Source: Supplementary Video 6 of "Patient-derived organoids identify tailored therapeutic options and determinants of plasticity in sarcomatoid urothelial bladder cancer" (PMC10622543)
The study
The authors grow organoids from a patient with sarcomatoid urothelial bladder cancer (the line SarBC-01) and from patients with conventional urothelial carcinoma, compare their features, and test drugs on them, including glucocorticoids.

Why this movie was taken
It belongs to an in vitro invasion assay done under glucocorticoid treatment. Single SarBC-01 cells (1000 per well) were plated in a low-adherence U-shaped well in medium with dexamethasone, a glucocorticoid receptor agonist, and left for 5 days to form a spheroid. About 70% of the medium was then replaced with Matrigel (day 0 of monitoring) and the well was followed in an Incucyte live-cell imager for the next 5 days. A companion movie shows the DMSO control. Doses of 0.1, 1 and 10 µM were used in the assay; the dose in this movie is not stated. Single bright-field panel, no fluorescent marker, 104 frames; no clock or scale bar is visible, and the frame interval is not stated.

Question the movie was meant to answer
How do the size, shape and edge of a dexamethasone-treated spheroid, and the surrounding gel, look over time in Matrigel?

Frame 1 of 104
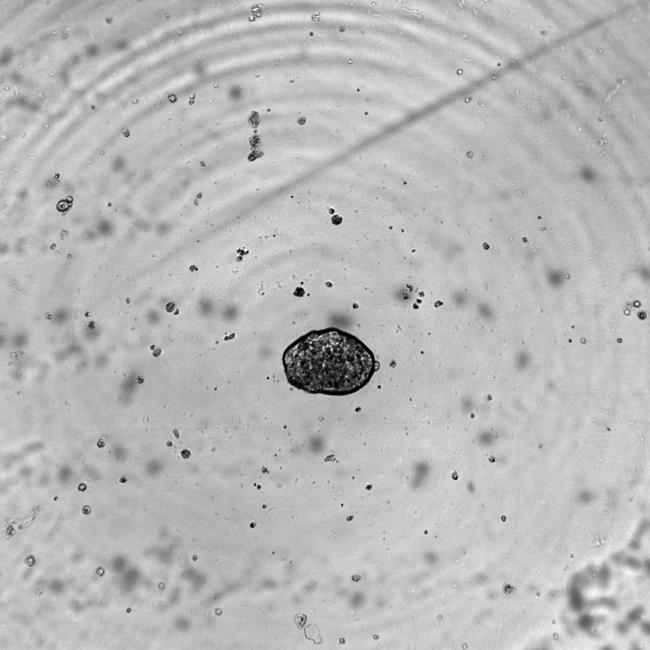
SarBC-01 cells have spent five days without a surface to hold, so they have gripped one another and built a single spheroid, now surrounded by freshly added Matrigel, a laminin- and collagen IV-rich mimic of basement membrane. Sarcomatoid urothelial carcinoma is a tumour in which epithelial cells have taken on mesenchymal traits. To invade, such cells typically loosen their contacts, anchor to matrix through integrins, pull with actomyosin and often cut a path with proteases. Dexamethasone activates the glucocorticoid receptor, which enters the nucleus and changes transcription; in two other bladder cancer lines it raised E-cadherin, lowered vimentin and inhibited invasion, yet increased cell growth (PMC6315905). Growth and invasion therefore need to be judged separately here. The assay asks whether treated cells stay together, grow or enter the gel.

At the start, the cells form a cohesive, slightly lobed ovoid with a sharp, continuous border and no strands entering the matrix. The dense interior reflects many stacked cells scattering light, so bright field cannot tell whether the core is alive. One or two small round bodies sit against one end, perhaps loosely attached cells or blebs. Scattered round bodies and small clumps, at several depths, are probably cells left out of the aggregate, or their remains; they predate any invasion and should not be counted as invaders.

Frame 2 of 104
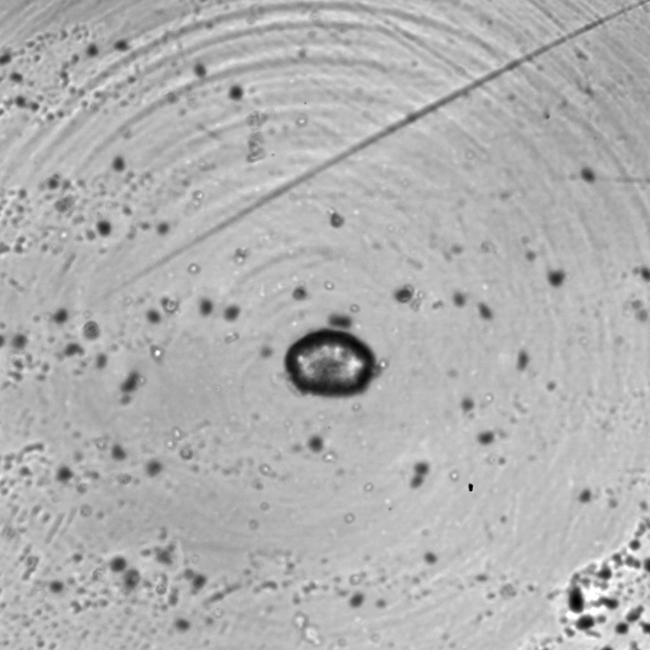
The spheroid shows no biological change over this one interval: its cells remain packed in the same ovoid, with the same position and nearly the same outline, and none has extended into the Matrigel. The apparently thicker rim and brighter centre come from a shift in focal plane, since bodies that were blurred are now crisp while previously sharp ones fade. They should not be read as a lumen opening, a core dying or a shell of cells forming, all of which would require many cells to rearrange or die within a single frame step.

The scattered cells and fragments around the spheroid also keep their places, which suggests that they are held by the setting gel or resting on the well wall, with little flow carrying them. The small bodies at the spheroid's end are still attached or close by. This is therefore still the starting state, too early to show any dexamethasone effect, and size is best compared between frames at matching focus.

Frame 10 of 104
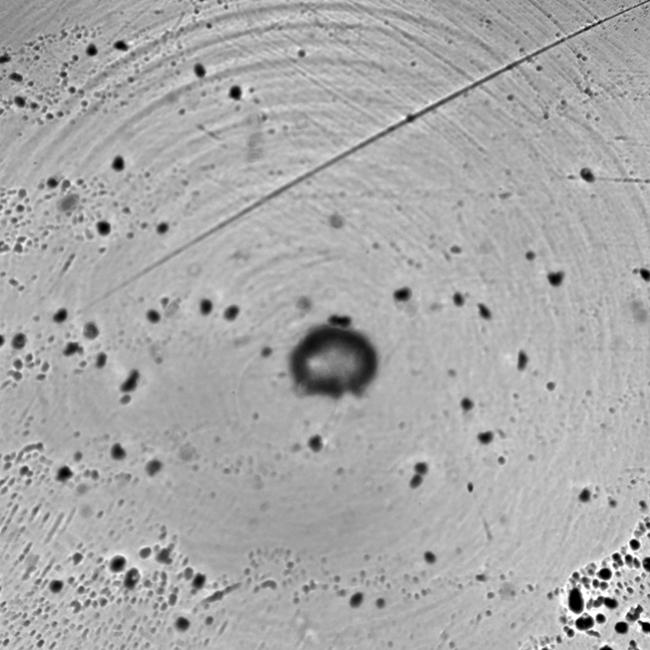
The spheroid stays cohesive, but its surface cells are becoming active along one side. Over these frames the outline draws in slightly along its long axis and rounds up, as expected if actomyosin tension and cell–cell adhesion are compacting the aggregate, though a slow rotation could look similar. On the flank facing the scattered lone cell, a small rounded bulge enlarges and very fine, hair-like extensions appear, so the border there is now ragged and notched.

The hairs are probably thin cell protrusions testing the Matrigel. Some already seem to pull: a ragged clump lying in the gel off that flank has crept toward the spheroid by about a twentieth of its width, while a blurred body beside it has not moved. The bulge could be a bleb or a cell loosening from the surface. No cell body has clearly left, so this is possible early invasion, and dexamethasone has not fully silenced the edge.

The current plane lies away from the spheroid, so its bright centre is still not a lumen. The dark pair beside it comes into focus when the spheroid blurs, so it probably sits at another depth and is not attached.

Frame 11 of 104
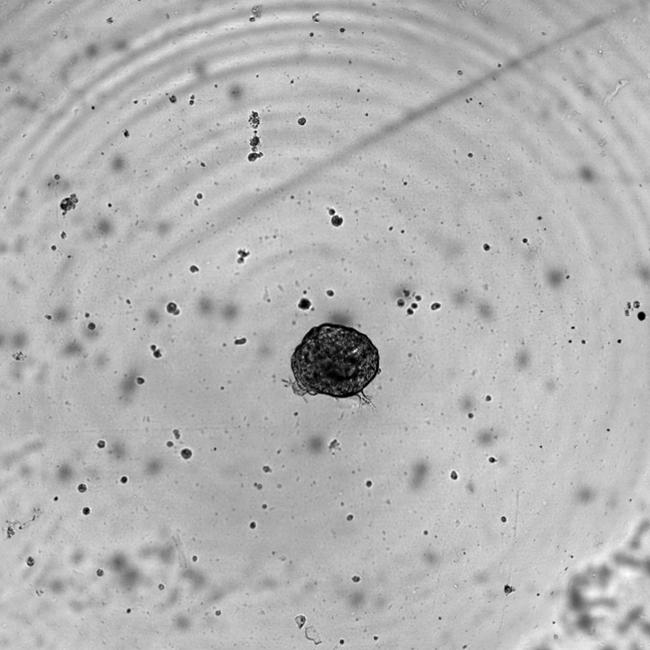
Surface cells on one flank of the spheroid have started to reach into the Matrigel, while the rest of the aggregate stays cohesive. With the spheroid back in focus, two separate sites on that flank carry fine, forked processes rooted in the border. One is a root-like tuft about a sixth of the spheroid's width; the other is a pale, ragged lobe with short hairs. This favours true cell protrusions over tensed gel strands. They match the notches seen one frame earlier, so they mostly became clearer and did not necessarily grow over this step.

Such processes are probably built by actin and anchored through integrins, letting a few edge cells probe and pull the matrix. Their clustering suggests a locally permissive gel or more motile cells. Elsewhere the border remains smooth, and no cell body has clearly left, so this is early invasion under dexamethasone, and its strength can be judged only against DMSO.

The dense, granular interior confirms there was no lumen, and the blurred dark pair lies at another depth.

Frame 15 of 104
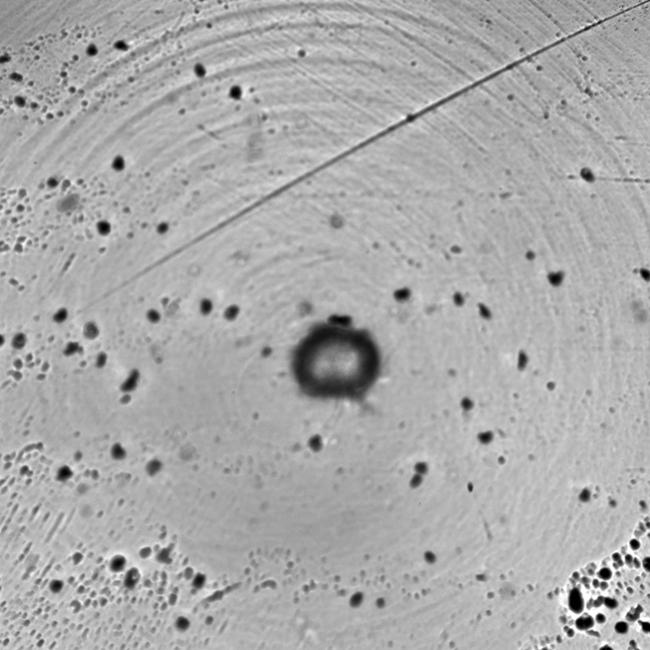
The spheroid's surface cells are now probing the Matrigel from more of its circumference, and the probing is dynamic. The forked tuft on the lower flank lengthens and branches over this interval, and its base still shows faintly in the current, defocused view. At the neighbouring site, the ragged hairs draw back into a short, pointed lobe. Fine, straight processes appear on a side that had been smooth, with short spikes and small buds on the opposite side. This weakens my earlier idea that one locally permissive patch of gel explained the activity.

Such turnover suggests actin-driven protrusions that probably lengthen where integrins hold and retract where they do not. The straightness of the new hairs could also mean tension, in the cells or in gel strands.

The body keeps nearly the same width, and no cell clearly leaves, so cell–cell adhesion still holds most cells together. Dexamethasone has not stopped edge exploration, but this is not yet dispersal. The pale centre is again defocus.

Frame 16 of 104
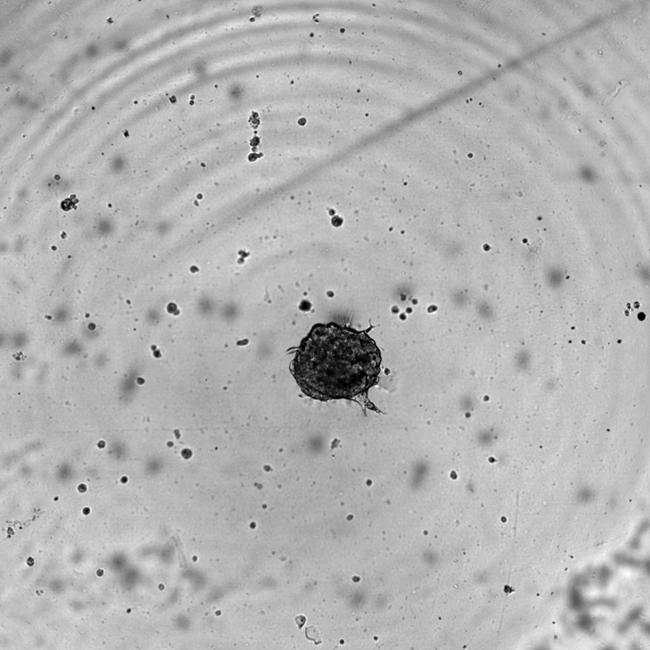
The spheroid's edge cells are moving from fine probing towards the first invasive strand. The forked tuft on the lower flank reaches about a third of the spheroid's width from the border, roughly twice its length at frame 11. It had already reached about that far in the sharp view at frame 14, so what is new is its form: it now holds a thick, spindle-shaped body beyond a narrower, branched base. This is probably a leader cell, or the front of one, moving its contents into the process while still tethered to its neighbours, though a thick process without a nucleus could look alike.

Forked or curved processes on two other flanks, and fine hairs at the top and along the lower edge, confirm probing at many sites. The body keeps its width and its dense, granular interior, and no cell has clearly detached. Under dexamethasone, then, cohesion holds in most cells while a few edge cells begin to invade.

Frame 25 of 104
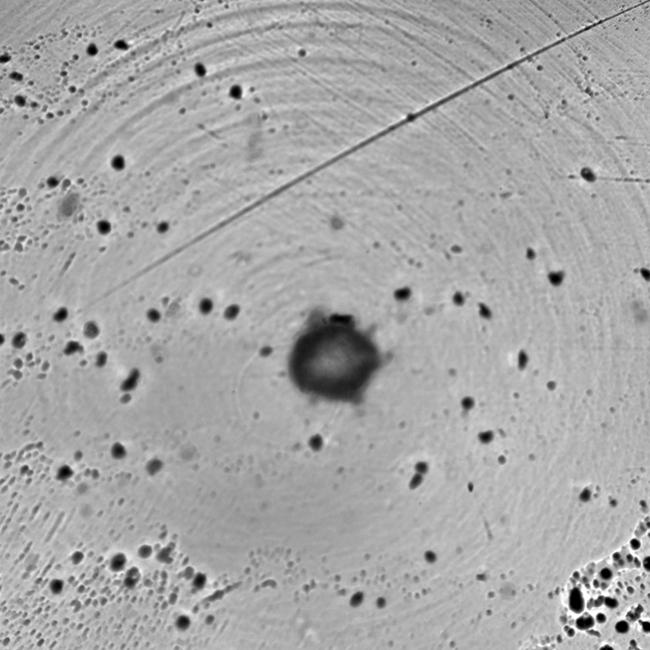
The spheroid's edge cells extend and withdraw, and the lower strand that looked like the start of steady invasion has pulled back. Its spindle-shaped body first rounds up at the end of a narrow stalk, then comes to sit against the border as a granular lobe as the stalk shortens. The tip probably lost its integrin grip, and actomyosin tension, with adhesion to its neighbours, reeled it in. The gel supports this: the clump off that flank, drawn inward while the first tuft grew, springs part of the way back between frames 14 and 20.

On the side flank, a new branched process reaches a small round body in the gel and brings it to the border by frame 24, a local display of grip and pull. At the upper flank, the forked process instead loses its visible link, leaving a small elongated body isolated in the Matrigel. This is the first possible detachment, though it could be a cell fragment, or still tethered by a thread too fine to see. Meanwhile new tufts and buds form at the top and lower edge.

The body keeps its width while its short axis lengthens, so its projection is about a fifth larger than at frame 1, from growth, flattening or rotation. There is no mass dispersal under dexamethasone. The current pale core and smooth rim again reflect defocus, although blurred projections still mark the edge.

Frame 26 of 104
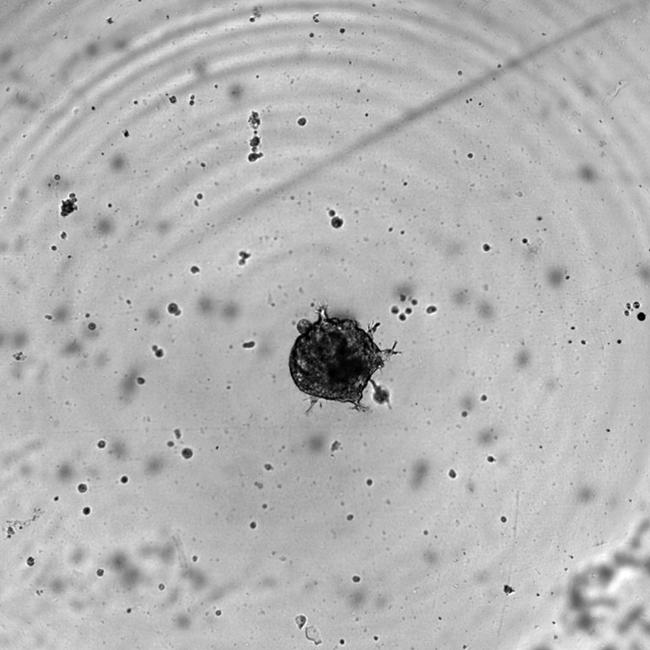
The spheroid's edge cells keep anchoring in the Matrigel at several separate sites, and most are still tied to the aggregate. With focus restored, branched processes stand at the top, side and lower edge where frame 25 already showed blurred projections, so these did not sprout in one step.

On the lower side flank, a rounded body about a fifth of the spheroid's width sits beyond a narrow stalk, with a thin spike pointing outward. This one does seem sudden, since the border there was smooth at frame 24 and frame 25 shows no blur or ring at its place. Its stalk is rooted well to the side of the lobe left by the withdrawn strand, and a branched tuft now stands where that lobe was. It is therefore probably a different cell, pushed or squeezed out quickly while a tether holds its rear, although rapid re-extension of the lobe cannot be excluded.

The elongated body at the upper flank lies close to the border among fine hairs, so detachment remains unproven. A smooth, paler round body bulges beside the top tuft, perhaps a loosening cell or a bleb. The main body keeps its width and dense interior, so cohesion still outweighs escape under dexamethasone.

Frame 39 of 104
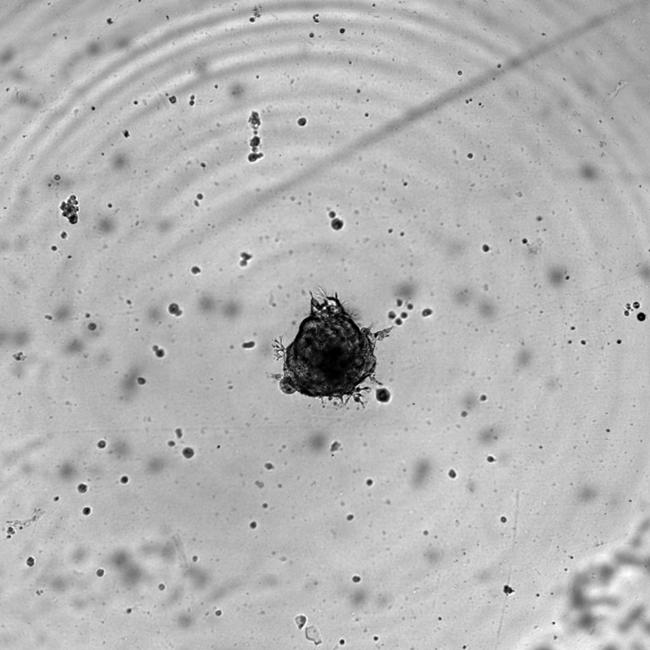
The spheroid's edge cells are now pulling on the Matrigel as well as probing it. Small bodies in the gel shift inward, most clearly the cluster facing the lengthening upper-flank process, by about a twentieth of the spheroid's width, while distant ones barely move. This suggests integrin-linked actomyosin traction, though gel settling could contribute.

At the top, a short column broadens into a crown of spiked prongs joined by taut, concave edges, making the body pear-shaped. Several adherent cells are probably advancing there together.

On the lower flank, the stalked cell loses its outward spike, and its tether thins to faint threads. At frames 31–32 it carries a large pale crescent, like a big bleb; afterwards it is smaller, dark and compact, with only a short spike facing the spheroid until an edge process comes up to it. It stays almost in place. Blebbing followed by shrinkage without migration fits a dying cell better than an invader, though bright field cannot show death.

The pale round body briefly stands clear of the border around frames 29 and 32, then regains contact and travels down the side flank to the lower edge. Separation and return rule against a fixed bleb and fit a loosely attached living cell. The main body keeps its width and lengthens slightly, so invasion under dexamethasone remains local.

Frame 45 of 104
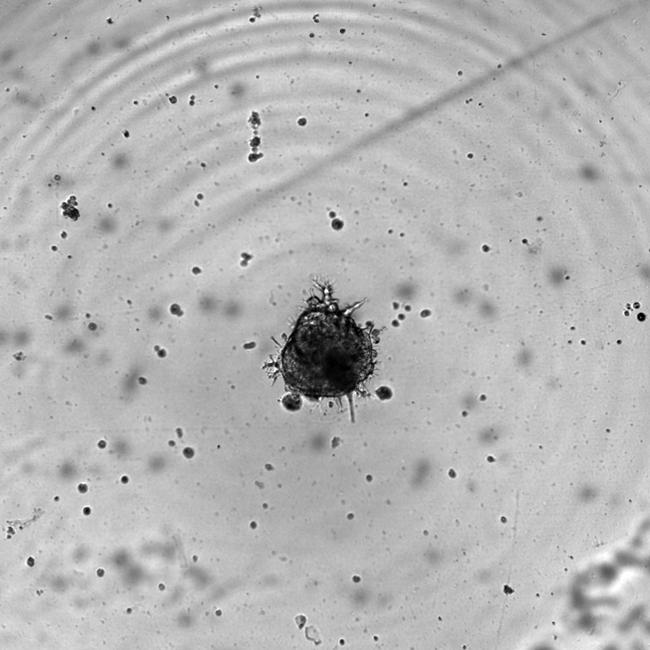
The spheroid's edge cells are turning their protrusions over quickly while pulling the Matrigel inward from several sides. Nearby bodies on opposite flanks and below the spheroid shift slightly toward it, and the shift fades with distance until farther ones barely move. This convergence favours integrin-linked actomyosin traction and makes simple settling of the gel less likely.

The crown at the top remodels into a narrow, spiked column that reaches slightly further as its base draws in, with a thick spike growing beside it. This looks like one or a few leader cells, so my "several cells advancing together" was probably too broad. At the lower edge, a straight process lengthens within a few frames to over a quarter of the spheroid's width. The upper-flank process rounds up, re-extends and then shortens to buds, so grip there is not sustained.

The pale body slips in and out of the border and ends bulging outward, still touching. The compact round cell stays rounded and does not migrate, so invasion under dexamethasone remains local. The body itself has slowly enlarged, to about 1.4 times its projected area at frame 1, which could reflect growth, flattening or loosening.

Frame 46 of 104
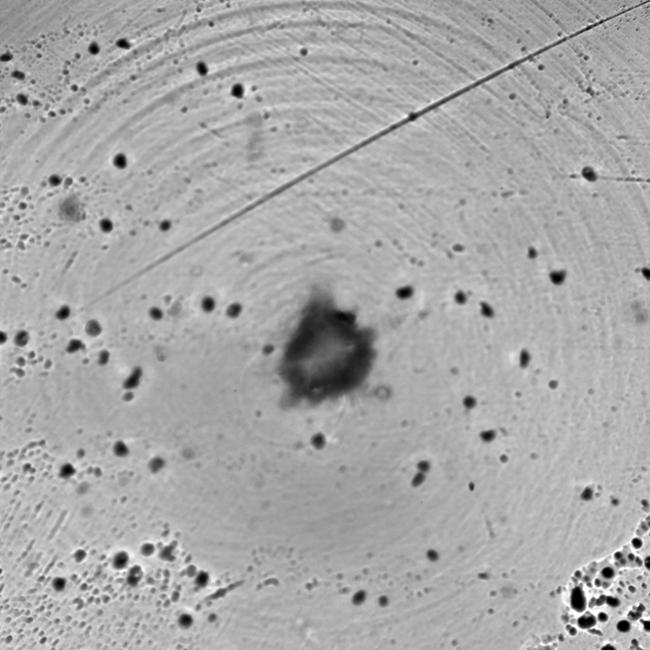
The spheroid shows no resolvable biological change over this single step. Its body keeps its place and width, the column at the top and the pale body at the lower edge persist as blurred projections, and the detached cell remains as a faint ring with the same gap. Loss of the fine processes and the pale centre reflect a focal plane now at the well surface, where its scratch and machining rings are sharp; they are neither retraction nor a dying core.

This plane does add something: the spheroid and its edge processes lie at a different depth from the plastic, so the cells are probably reaching through Matrigel and not spreading on the well. The dark body close to one side flank was already a faint blur there, so it is not a newly escaped cell. Such bodies, apparently resting on the plastic, could serve as fixed references for judging whether gel-held bodies are really pulled inward.

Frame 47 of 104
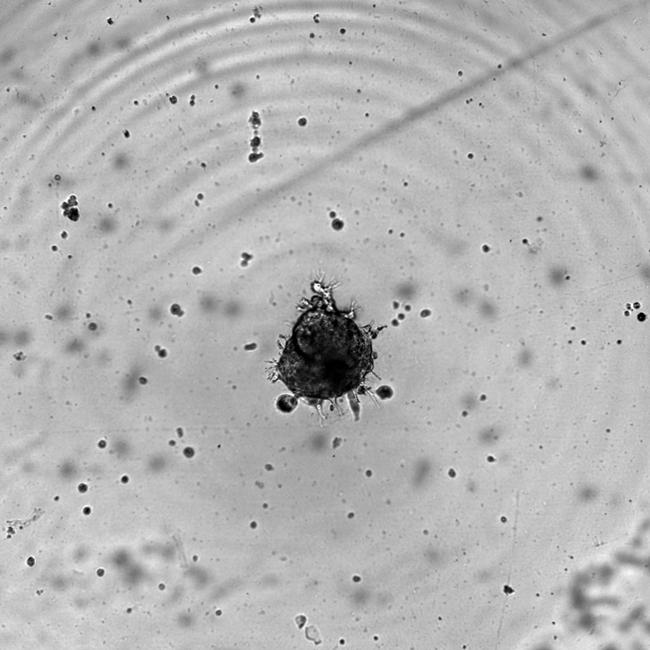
The spheroid's edge cells remain anchored in the Matrigel around most of the circumference. With focus back on their plane, processes reappear where frame 46 showed only blurred projections, so this is not a burst of sprouting and supports my reading that their loss there was not retraction.

The clearest invasive form is at the lower edge, where a broad, tapering spindle reaches about a third of the spheroid's width into the gel. Its thickness suggests a cell elongating outward with its rear still attached, and not just a thin actin protrusion. The top column ends in a rounded tip bearing a fan of spikes, consistent with a leader cell gripping matrix in several directions. The upper-flank process is branched again, pointing toward the small bodies it may be pulling.

The pale body stays round against the border, and the detached cell remains round and in place. A curved crease inside the spheroid probably marks overlapping lobes. The body's width is unchanged, so cohesion still dominates under dexamethasone.

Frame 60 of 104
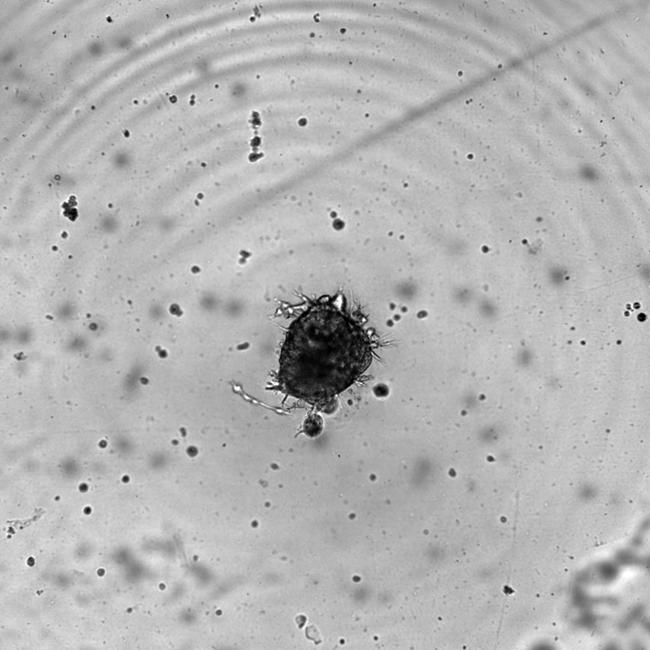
The spheroid's edge cells have produced the farthest reach so far, while older strands failed. At the lower edge, the spindle forks around the ragged clump lying in the gel, which jumps toward it within a frame or two. By frame 50 the clump has gone and the spindle is shrinking into the border, leaving a trail of fine fragments. A protruding cell probably gripped the clump and hauled it in, perhaps breaking or taking it up.

Beside the round body, another forked process advances sideways and becomes a thin, curved strand nearly a spheroid-width long. It then shortens modestly, thickening into a beaded form. This could be an elongated invading cell or a long tether under tension; fine threads near its rear suggest it is still connected, so escape is unproven. The small gel-held body nearest it had been creeping toward the spheroid but reverses as the strand appears and moves outward, toward the strand. The strand is therefore probably pulling the gel itself, while bodies on the opposite flank continue inward.

The round body, called pale earlier, shifts along the border and now sits outside it with a short spike, supporting a living, loosely held cell over a bleb. A second pale round body sits beside it. The top column collapses as new sideways branches form. The spheroid loses its crease and becomes more ovoid, its projection up by under a tenth. Under dexamethasone, invasion remains exploratory, with most cells cohesive.

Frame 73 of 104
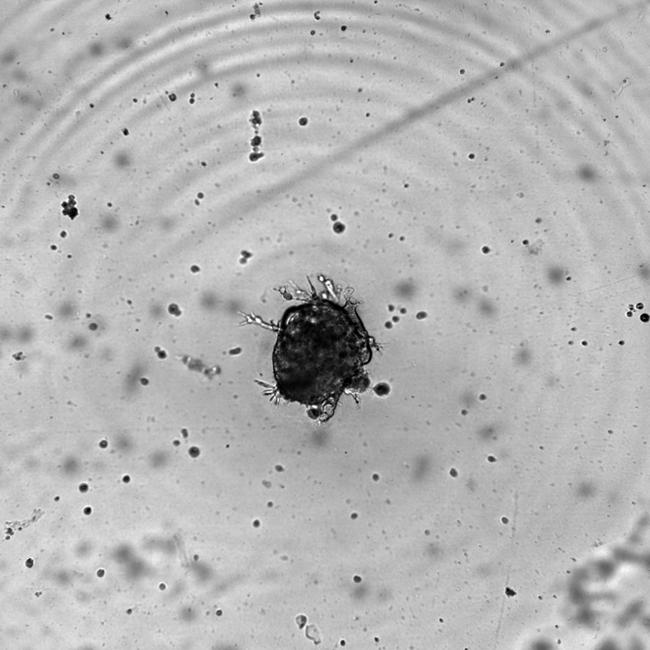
The spheroid has released a cell that migrates into the Matrigel, the strongest evidence of single-cell invasion so far. The long strand beside the lower edge gathers a bulbous rear and, around frames 63–65, loses its fine rear threads. The whole body then moves outward, its rear advancing by about two-thirds of a spheroid-width, as expected if front adhesions pull while actomyosin contracts the back. So it was an elongated cell and not just a tether. It later becomes shorter, beaded and blurred while the spheroid stays sharp, so it has probably changed depth, though fragmentation or death is possible. The small gel-held body nearby keeps shifting outward with it, probably pulled by its traction.

Other edge cells behave differently. The round body outside the lower edge is drawn back to the border and gives way to small buds and new processes. The second granular round body beside it instead travels along the border to the lower side flank, where it comes to bulge right next to the compact, detached cell. A branched process grows on the upper flank and thick prongs lengthen at the top. The main body is slightly broader and rounder, its projection up by about an eighth, which could reflect rearrangement or re-entry of cells as much as growth. Under dexamethasone, most cells stay cohesive, but escape is not abolished.

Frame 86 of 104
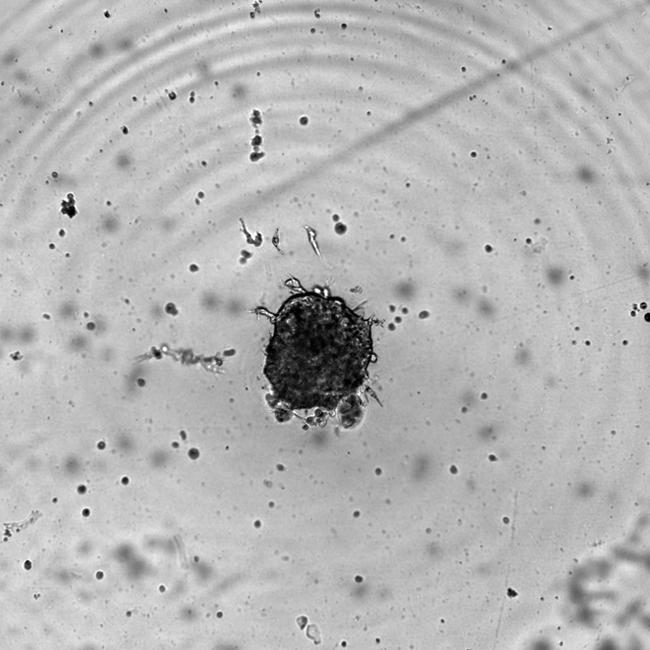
The spheroid has moved from releasing one cell to releasing several. At the top, a thick prong stretches into a long strand, its link to the border breaks, and it continues outward as a separate spindle. Beside it, other small elongated bodies change shape as they move outward, leaving three in the Matrigel by now. Changing shape while advancing suggests mesenchymal migration, though the smallest could be fragments.

The earlier escapee is sharper and longer, with branches and a beaded body, which makes death or fragmentation less likely.

On the lower side flank, the granular round body that had travelled along the border bulges over the compact detached cell at frame 75, and that cell never appears separately again. The bulge stretches out on a stalk, becomes two- or three-lobed, is drawn back almost flat against the border by frames 81–82, then swells out again at the lower edge. Because the compact cell had neither moved nor spread for tens of frames, it was probably engulfed or fused with, or else swept back into the aggregate; overlap in depth could also hide it. The resulting lobe could be a giant cell or a small cluster.

The main body is broader, its projection up by almost a fifth, perhaps through growth or flattening. Under dexamethasone, most cells still cohere, but "exploratory" no longer describes the invasion.

